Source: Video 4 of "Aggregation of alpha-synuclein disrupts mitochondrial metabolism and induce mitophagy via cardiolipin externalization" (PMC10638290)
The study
The authors use a light-induced protein aggregation (LIPA) tool, in which a plant photoreceptor (CRYolig2) designed to cluster under blue light is fused to mCherry, with or without alpha-synuclein, a protein linked to Parkinson's disease. They test what alpha-synuclein aggregation, as distinct from overexpression, does to mitochondria.

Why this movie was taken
It is one of a series of live recordings of HEK cells at different durations of blue-light stimulation. These cells stably express LIPA-Empty, the control construct without alpha-synuclein (CRYolig2 fused to mCherry; red), and also mitochondria-targeted GFP (mitoGFP; green). By the caption, they had been stimulated for 12 h. Single panel, live microscopy. The printed clock runs from 0.0 to 237.5 s over 96 frames, about 2.5 s apart (the legend says 5 min of imaging; the methods give one 2 µm stack about every 2 s). Scale bar 10 µm.

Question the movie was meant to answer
After 12 h of blue light, how is the control red protein distributed, and do any clusters of it come into contact with mitochondria, how often and for how long?

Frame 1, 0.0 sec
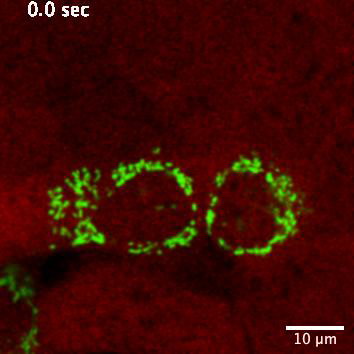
These HEK cells carry two reporters: mitoGFP, which marks the mitochondria, and LIPA-Empty, which is CRYolig2 fused to mCherry without alpha-synuclein. Blue light drives CRYolig2 molecules to bind one another. In other work such clusters disperse in the dark, so in this control any clustering reflects the photoreceptor alone. The test is whether 12 h of light leaves the control protein in lasting bodies that touch mitochondria.

At the start, LIPA-Empty is spread through the cells with no distinct clusters, its mCherry signal forming a weak haze across nearly the whole cell layer. Oligomers too small to resolve could still be present. The haze dims in a strip beside the labelled cells, probably a gap or a thin cell edge, and also extends inside the mitochondrial rings, so the protein probably enters nuclei.

Mitochondria crowd the cytoplasm around two nucleus-sized spaces about 13 µm across, as expected in HEK cells, where the nucleus leaves only a narrow rim. They appear as short rods, grains and small loops, denser in patches; one optical section would also cut longer tubules into pieces, so this does not establish fragmentation. Most neighbours have mCherry but no visible mitoGFP, probably because expression is uneven. With no clusters, there are no contacts to score yet.

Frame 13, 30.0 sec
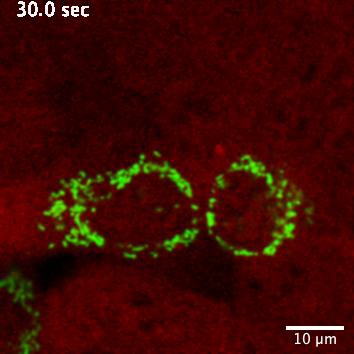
One compact LIPA-Empty body now stands out from the diffuse pool, so the control protein is no longer entirely without visible clusters. It is about 1.5 µm across, brightens over roughly 5 s around 10 s, then stays in nearly the same place. A second focus, barely above the haze, flickers from about 15 s in the cell below. The haze does not visibly thin, but so small a body would draw too little protein to show, so this cannot separate assembly from drift into the optical section; the light used to excite mitoGFP could also drive CRYolig2 clustering. Either focus could instead be a lysosome, since mCherry resists acid quenching and is released from some fusions inside lysosomes (PMC3931630). The nearest labelled mitochondria lie roughly 3 µm from the clear body, so there is no contact.

The mitochondria remain mobile: those beside the left nucleus regroup, and short rods beneath it slide and change angle over a few seconds. The nuclear spaces hold still, so this is movement within the cell, probably motor-driven along microtubules. Fusion or fission cannot be separated from rods overlapping or leaving focus.

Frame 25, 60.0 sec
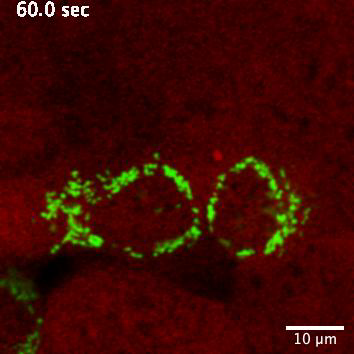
The control protein now concentrates at two places, though only one LIPA-Empty body is plain. The first persists without growing while most of the protein stays diffuse. The faint focus in the cell below shows in most frames from about 45 s at the same spot, close to the detection limit. That persistence means it is probably a real structure lying near the edge of the optical section or slowly gathering protein, so slow clustering during imaging is not excluded. The first body jitters within about half a micrometre until 55 s, then shifts roughly 1 µm toward the labelled cells by 60 s. One short step could be transport or local cytoplasmic flow. About 3 µm still separates it from the nearest labelled mitochondria, so there is still no contact.

Above the left nucleus, mitochondria part from the neighbouring row and form a small ring, closed at 50 to 55 s and open again by 60 s. That brief closure suggests a bending tubule rather than a stable, stress-type doughnut. Beneath the right nucleus, a thin tubule dims before a gap appears, more consistent with leaving focus than with clear fission.

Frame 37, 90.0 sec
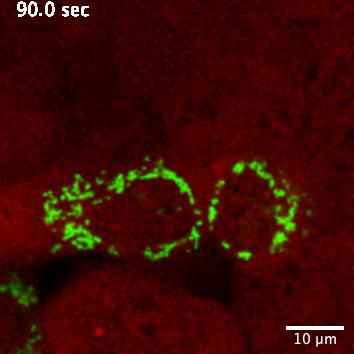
The faint second LIPA-Empty focus becomes a clear body, so the control protein, or at least mCherry, is concentrated at two sites, although most stays diffuse. Its contrast roughly triples between about 60 and 87 s at nearly the same spot in the cell below the labelled pair, while its width stays near 1.3 µm. Brightening in place fits a body rising into focus or slowly gathering protein; a lysosome remains possible. That cell shows no mitoGFP nearby, so contact cannot be scored there.

The first body stays put until 80 s, then moves about 2 µm toward the labelled cells. By 85 to 87.5 s only about 1 µm separates its edge from a mitochondrion of the right-hand cell, and it draws back slightly by 90 s. It also turns broader and fainter, as a body leaving the focal plane would, though dispersal is possible. There is no visible contact.

Beneath the left nucleus, a short mitochondrion travels about 3 µm toward the neighbouring cluster, mostly between 70 and 80 s, consistent with motor transport. Above, mitochondria align into a nearly continuous row by 85 s; fusion or simple overlap could explain this.

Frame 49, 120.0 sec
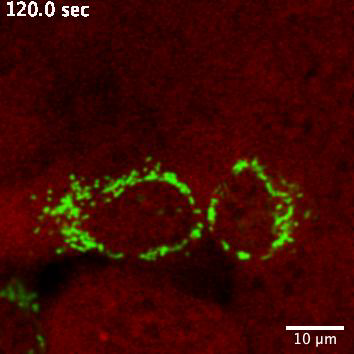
The control protein stays mostly diffuse, and its few bodies show no attachment to mitochondria. The first LIPA-Empty body brightens again at 95 s, about 1 µm nearer the right-hand labelled cell's mitochondria, then is lost by 100 s. Its return after fading at 90 s favours movement through the focal plane over dispersal, although its final loss could be either. A gap of roughly 1 µm remains at closest approach, so this is a near pass without visible contact. The second body persists and creeps about 1 µm over the interval without clear growth; its own cell's mitochondria remain unlabelled.

Beside the left nucleus, mitochondria gather into a denser clump while small grains appear farther out from about 105 s, suggesting traffic in both directions, with focus shifts also contributing. Beneath it, a dim mitochondrion becomes a thin rod lying along the nuclear edge by 110 s, probably turning or entering focus. The row above now shows separable parallel strands, which favours overlap over fusion for its earlier continuity.

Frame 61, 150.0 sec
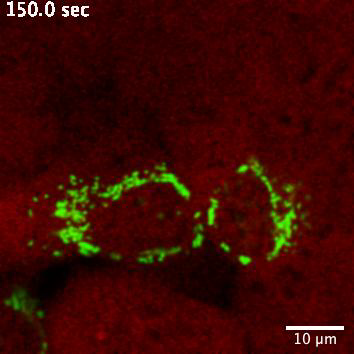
The control protein stays mostly diffuse and free of visible mitochondrial contact. The first LIPA-Empty body does not return, so dispersal and loss from focus remain equally open. The second stays bright until about 140 s, then loses roughly a third of its contrast by 150 s without moving or changing width. The nearest labelled mitochondria, probably in the adjoining cell, lie about 10 µm away.

The neighbouring cells are drawing apart: the dark gap beneath the labelled pair is by now about half again as large as at the start. Retraction of the cell edges could do this, as could a slow tilt or focus change.

Beside the left nucleus, mitochondria that lay as separable parallel rods until 130 s draw into compact clumps by 145 s, with clearer spaces between them. Motor-driven traffic could bunch them, but rods tilting out of the section would also look shorter and thicker. Because no visible LIPA-Empty body is involved, ordinary mitochondrial movement probably explains it.

Beneath the left nucleus, one row separates into two strands by 150 s, again more consistent with overlap than with fission. The thin rod beside it fades, probably leaving focus.

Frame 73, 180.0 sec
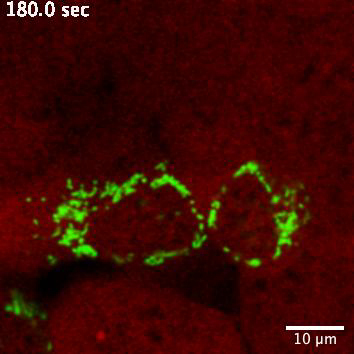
The control protein keeps its mostly diffuse distribution, with no visible contact between a LIPA-Empty body and mitochondria. The second body fades to about half its usual contrast at 155 s, then recovers from about 160 s in the same place without obvious growth, so its fading was probably a focus change rather than dispersal. It remains about 9 µm from the nearest labelled mitochondria; the first body stays out of view.

Above the left nucleus, the row of mitochondria opens into two groups by about 160 s, with one or two small grains left in the gap. Fission could do this, but parallel strands sliding apart or leaving focus would look the same. One short mitochondrion meets the row at 170 to 175 s and is apart again by 180 s, a brief touch or overlap rather than lasting fusion.

Small mitochondria line up along the right edge of the left nucleus from about 160 s, forming a beaded chain between the upper row and the cluster below. They could be moving along the narrow cytoplasmic rim or rising into focus; a tubule visibly breaking into beads is not seen. At the right nucleus, the lowest mitochondrion slides about 1.5 µm along the nuclear edge.

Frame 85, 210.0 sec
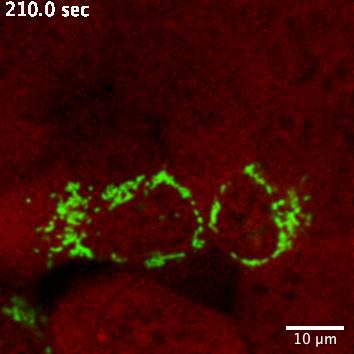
The control protein stays mostly diffuse and makes no visible contact with mitochondria. The one remaining LIPA-Empty body holds its place without growing, about 9 µm from the nearest labelled mitochondria, and no new body appears. Its contrast is steady until 207.5 s, then drops by about a third at 210 s, too abruptly for bleaching and probably another focus change.

The clearest mitochondrial change is at the lower edge of the right nucleus, where a short mitochondrion and its neighbouring grains give way to a curved tubule about 7 µm long between 195 and 205 s, nearly reaching the dense cluster beside it. Fusion or stretching could do this, but the thin mitochondrion beneath the left nucleus also sharpens by 210 s, so tubules entering the section are more likely. That supports reading some of the separate grains as parts of longer tubules.

Above the left nucleus, the short mitochondrion rejoins the row by about 195 to 200 s and stays there through 210 s, so my "brief touch" reading is less secure; fusion is possible but unproven. The cluster to its left loosens as small rods appear on its outer side.

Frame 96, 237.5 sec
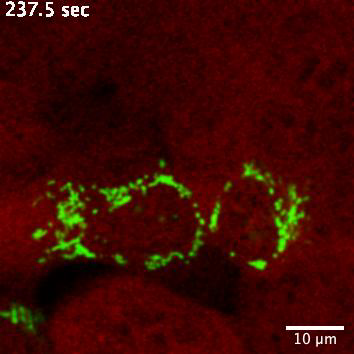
The control protein ends the recording mostly diffuse. The remaining LIPA-Empty body stays at about half its earlier contrast but is still faintly present in the same place at 237.5 s, so it has sunk toward the edge of the section or lost some protein rather than vanished. Across the movie, neither body visibly touched a labelled mitochondrion, so there is no contact duration to measure. With two bodies, few labelled cells and possible movement out of the section, that is weak evidence that contact is rare.

Beneath the right nucleus, the curved tubule gives way by 215 to 220 s to a compact mitochondrion flanked by gaps and grains. Fission or retraction could do this, but so could the tubule leaving the section. Beneath the left nucleus, the straight thin mitochondrion bends into a wave and at 232.5 s nearly joins the chain along the nuclear edge, then separates again, showing a flexible, mobile tubule. A compact mitochondrion also appears on the outer side of the left cluster by 225 s. Mitochondria thus keep moving and reshaping without any visible LIPA-Empty body beside them.

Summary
CRYolig2 clusters under blue light, so LIPA-Empty shows what the photoreceptor does without alpha-synuclein. MitoGFP marks mitochondria, but only some cells visibly carry it. After 12 h of light, LIPA-Empty stayed mostly diffuse from 0 to 237.5 s. One compact body appeared at about 10 s near the labelled cells, moved about 2 µm toward them after 80 s, stayed within roughly 1 to 2 µm of a mitochondrion from 85 to 97.5 s, and was lost by 100 s. A second, in the cell below, was a barely visible focus from about 15 s, brightened in place between 60 and 87 s, dimmed around 155 s, recovered by 165 s, and persisted at about half contrast from 210 s to the end. Neither visibly grew wider. They could be CRYolig2 clusters or lysosomes holding mCherry.

Mitochondria around the two nuclei stayed mobile, probably through motor transport: one travelled about 3 µm around 70–80 s, others clumped by 145 s, and a tubule appeared between 195 and 205 s and was gone by 220 s. Movement through focus explains much of this as well as fusion or fission would.

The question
Partly answered. The distribution is clear within these few cells: LIPA-Empty is mostly diffuse, with no clear bodies at 0 s and only two later (60, 120 and 180 s). In other work about half of HEK cells strongly expressing LIPA-Empty carry inclusions by 8 h of light, and none do in the dark (PMC8936469), so rare bodies here fit weak clustering. Observed contacts number zero, so there is no duration to measure. The first body gives the only useful test, between about 10 and 97.5 s, with an edge-to-edge gap of about 0.6 to 1 µm at 95–97.5 s. The second stayed roughly 9 to 11 µm from labelled mitochondria, while its own cell's were unlabelled. Contacts out of focus, shorter than 2.5 s, or with unresolved oligomers would be missed. The movie cannot show what alpha-synuclein adds; in the matching 12 h alpha-synuclein recording, large bodies lie against mitochondria.

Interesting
1. Weak mitoGFP spots persist inside the left nuclear space from 0 to 237.5 s, shifting with it. They may be mitochondria in a nuclear fold or blurred from above or below the nucleus; mistargeted GFP is also possible. The persistence is fairly sure, the cause is not. A full-depth stack with DNA, lamin and TOM20 labels would separate these.

2. Neighbouring cells appear to part. The dark gap below the labelled pair grows by about two-thirds, mostly by 160 s, and the lower-left mitochondria shift about 4 µm after 80 s, against about 1.5 to 3 µm for the pair over the whole movie. Unequal movement argues against stage drift alone. Retraction, perhaps from light stress, is possible; tilt or focus change remains. Membrane labelling and unilluminated controls would test it.

3. The bodies are rare, and the second is nearly stationary. The one cell in the unstimulated LIPA-Empty recording shows none, which favours light-driven clusters, but a lysosomal origin is not excluded. LAMP1 labelling would test it, as would returning cells to darkness: LIPA-Empty inclusions disperse in the dark (PMC8936469), whereas mCherry in lysosomes should remain.

